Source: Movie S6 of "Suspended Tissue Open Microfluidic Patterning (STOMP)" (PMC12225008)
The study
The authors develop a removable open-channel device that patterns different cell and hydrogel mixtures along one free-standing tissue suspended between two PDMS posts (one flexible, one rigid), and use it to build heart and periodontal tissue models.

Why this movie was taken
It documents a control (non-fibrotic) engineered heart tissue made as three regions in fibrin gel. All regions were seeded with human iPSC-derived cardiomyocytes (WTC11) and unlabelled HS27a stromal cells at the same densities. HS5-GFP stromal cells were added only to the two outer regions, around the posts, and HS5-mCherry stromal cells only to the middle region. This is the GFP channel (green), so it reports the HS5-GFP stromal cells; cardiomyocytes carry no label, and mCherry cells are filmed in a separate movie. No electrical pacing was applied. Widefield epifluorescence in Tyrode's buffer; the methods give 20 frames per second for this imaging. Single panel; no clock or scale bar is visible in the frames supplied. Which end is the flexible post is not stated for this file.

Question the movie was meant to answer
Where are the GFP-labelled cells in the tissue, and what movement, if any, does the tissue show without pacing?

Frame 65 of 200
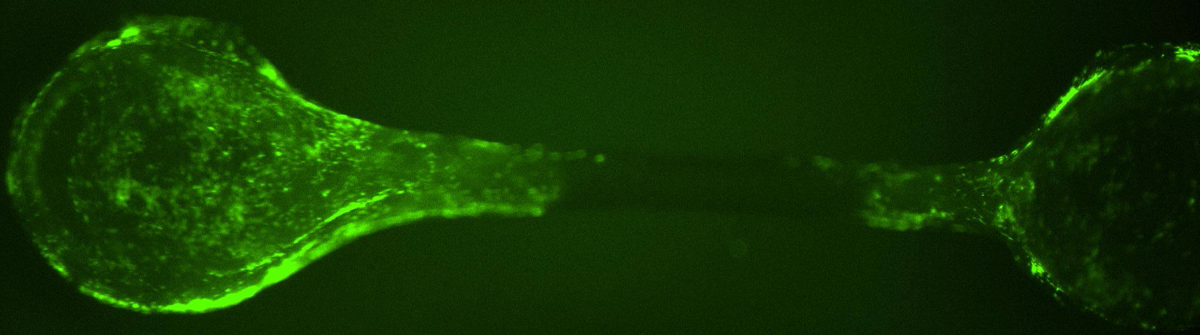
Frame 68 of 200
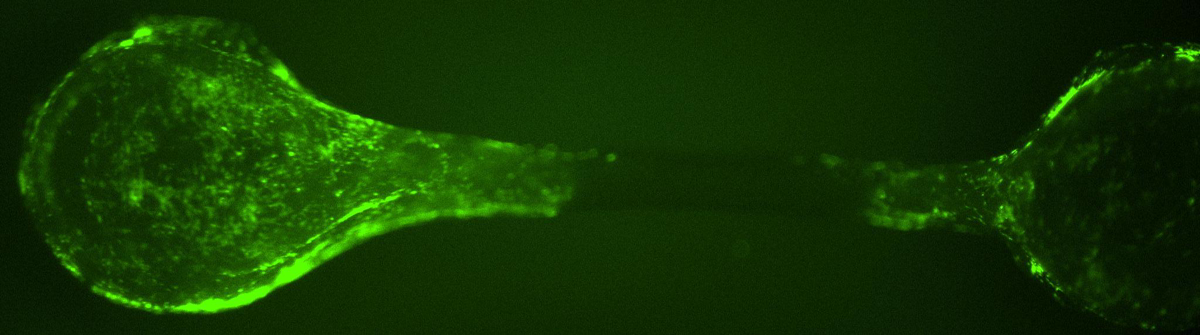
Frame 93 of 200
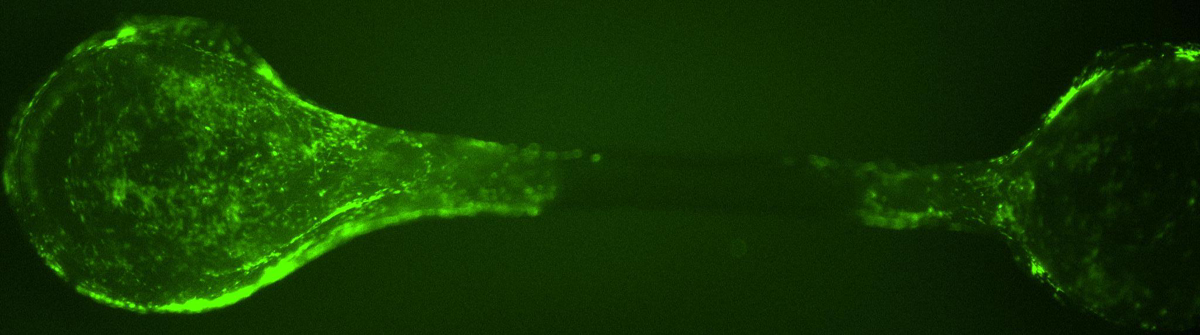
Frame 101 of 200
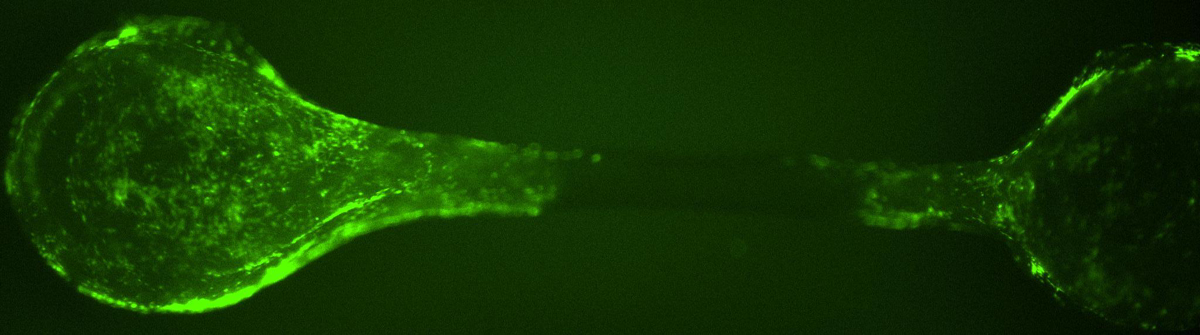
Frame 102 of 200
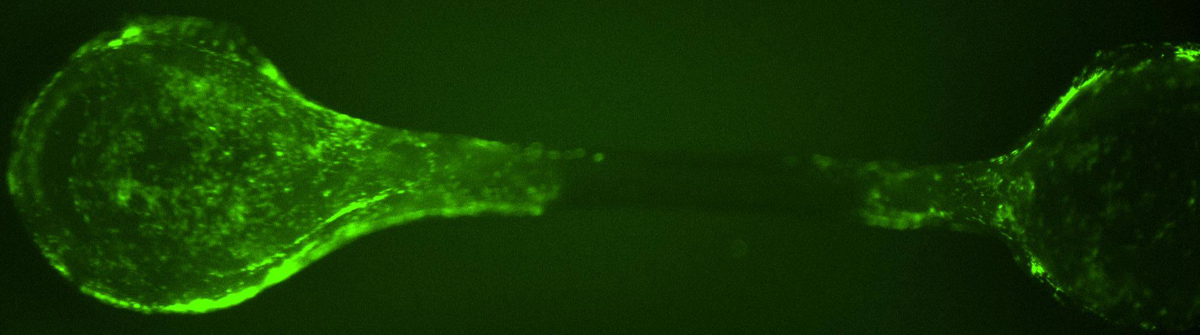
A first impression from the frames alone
The local contraction shifts from late to early across successive beats, like two weakly coupled pacemakers slipping in phase. Seen: this arm holds on late in the second beat (about frames 42-52), more weakly and briefly in the third (76-80), and shows no clear offset event around the fourth onset. It then acts early before the fifth, sixth and seventh. The kymograph supports the late part, with long falling shoulders after the second and third beats only. Inference: a steady late-to-zero-to-early progression suggests a patch with its own rhythm drifting against a second site, rather than a random change of origin. Local pull starts near 126, 150 and 176 are about 1.2 and 1.3 s apart, while the full beats they precede are about 1.1 and 1.45 s apart. The patch might therefore be the more regular clock, with a variable exit delay. Only two local intervals exist and onset times carry errors of a frame or more.

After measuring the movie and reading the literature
Two rival beat starters in engineered heart strip
In one unpaced strip of engineered human heart tissue, part of one arm contracts once per beat at its own time, from about 0.5 s after to 0.3 s before the rest of the strip, and which end of the strip shortens first changes with that timing, which suggests two competing starting points rather than a steady drift.

First the limits: this is one tissue, seven beats in each of two movies, with contraction standing in for electrical activity. Pacing of each arm, calcium or voltage imaging and an uncoupler were not available, so the cause is untested.

An unpaced heart strip should contract as one muscle. Here one arm, beside the moving post, keeps partly its own time. I measured its shortening as the distance between labelled cells on the post and cells further along. It shortens once per beat, in 7 of 7 beats, by 2.1-2.7 px against noise of 0.13 px. When it acts alone, the post is pulled inward and the remote strip the opposite way, as a local contraction must do. In beats 2 and 3 the arm stays slack through the main twitch and contracts afterwards. Nine tracker choices agree.

The lag runs +3.1, +10.8, +7.5, -2.1, -4.5, -3.5, -5.7 frames, from 540 ms late to 285 ms early. The first reader's late and early events are real, but beat 1 is also late and beat 4 does contain an early local contraction, so the order is not a steady slide. Independent clocks give so monotone a trend 29% of the time. The arm is nominally the steadier clock (CV 0.11 against 0.20), but not securely (p~0.09).

Movie 6 alone does not show that the two sites are coupled (shuffle p=0.59). Movie 7 of the same tissue argues that they are: in 6 of 7 beats the strip is tugged toward the same post 5.6 +/- 0.28 frames before the twitch, and tug and twitch intervals correlate at 0.99 (shuffle p=0.025). The arm carries no mCherry, so its role there is inferred.

The order of shortening changes too. In 5 of 5 Movie 6 beats with the arm late or leading by 3.5 frames or less, the rigid-post end shortens first; with leads of 4.5 and 5.7 frames the order is narrowed and then slightly reversed. In Movie 7 the left half precedes the right end in 6 of 6 locked beats and follows it in the seventh. Removing the arm's passive pull changes little. Two competing starters joined by a slow exit fit best, at about 0.6. Against a sharp rule, the fused beat overlaps Movie 7's leads when timed by remote pull, and Movie 7's mid-strip is near-simultaneous.

The paper reports capture under pacing and one spontaneous rate per tissue; I found no regional timing in Fig. 3, text or supplement. Nearest is PMC9583221, where either end of a two-part engineered tissue can lead. What is left is a spontaneous, beat-by-beat case in one control tissue.

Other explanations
1. Reader's version, two weakly coupled clocks slipping steadily from late to early. For: overall order in Movie 6; arm CV nominally lower (0.11 vs 0.20, p~0.09). Against: the lag first grows (+3.1 to +10.8), then plateaus; Movie 7 is locked in 6 of 7 beats. Beats 2-5 could be one slip ending in locking. About 0.15.
2. Two uncoupled sites with similar rates. For: Movie 6 cannot reject it (lag range 40%, shuffle p=0.59). Against: Movie 7 interval r=0.99 and the change of shortening order. About 0.08.
3. A third, shared pacemaker whose impulse reaches arm and strip by different routes. For: the locked lead in Movie 7 and near-simultaneous mid-strip shortening. Against: needs a change of route or site to explain the lags of Movie 6. About 0.1.
4. One pacemaker in the strip with slow entry into the arm. For: beats 1-3. Against: the arm is first in 4 of 7 beats. Less than 0.05.
5. Artefact (tracking, focus, drift, spliced frames). Against: nine tracker variants, stable brightness, 0.2% saturated pixels, no repeated frames, opposite motion either side. About 0.02.
Mechanical triggering by stretch (the slack arm is stretched about 0.4 px in beats 2 and 3) is not a separate rival but a possible form of the coupling; untested.

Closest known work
NEAREST: PMC9583221 (opened by keyword): optical mapping of two-part hiPSC engineered heart tissues; the sinoatrial end leads in 7 of 8 and the lead site shifts to the atrial end in 5 of 8 under ivabradine. Same: two ends of one engineered tissue can each start the beat. Differs: engineered cell types and a drug-induced shift. Left as new: spontaneous beat-by-beat change in a nominally uniform control tissue, with the local contraction of one site timed directly, in one tissue.
PMC8920264 (opened): pacemaker region moves between consecutive beats in 2D stem-cell cardiomyocyte cultures; no local contraction timing.
PMC3123623 (opened): few-cell cardiomyocyte networks joined by fibroblasts lose and regain synchrony; delays of ms.
PMC5929561 (opened): 102 ms step delay or block across a fibroblast spheroid; stimulated tissue.
PMC5684290 (opened): the more stable cell sets the rhythm in a model fitted to cell pairs.
PMC13492994 (opened): strain-asynchrony metrics in 670 microbundles; no beat-by-beat reversal in the passages read.
PMC13710728 (opened): induced re-entry in dumbbell engineered tissues.
PMC6864514 (abstract only): engineered pacemaker nodes and source-sink mismatch.

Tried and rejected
Steady monotone slip: beat 1 and the final plateau contradict it, and Movie 7 is locked. Arm as the more regular clock: p~0.09, and in Movie 7 pull and twitch vary alike. Late arm beat prolonging the next main interval: rank correlation 0.77, matched or exceeded in 17% of independent-clock runs. My first lead for Movie 7 (4.5 frames) used a 20% rise and was not comparable with Movie 6's half-rise; it is 5.6 by half-rise. My first chance figure for Movie 7 (0.005%) assumed normal, independent jitter and is replaced by the shuffle p=0.025. A sharp capture threshold: not supported, since the fused beat overlaps Movie 7's leads when timed by remote pull. Tracking the left post in Movie 7: only faint compressed outlines.

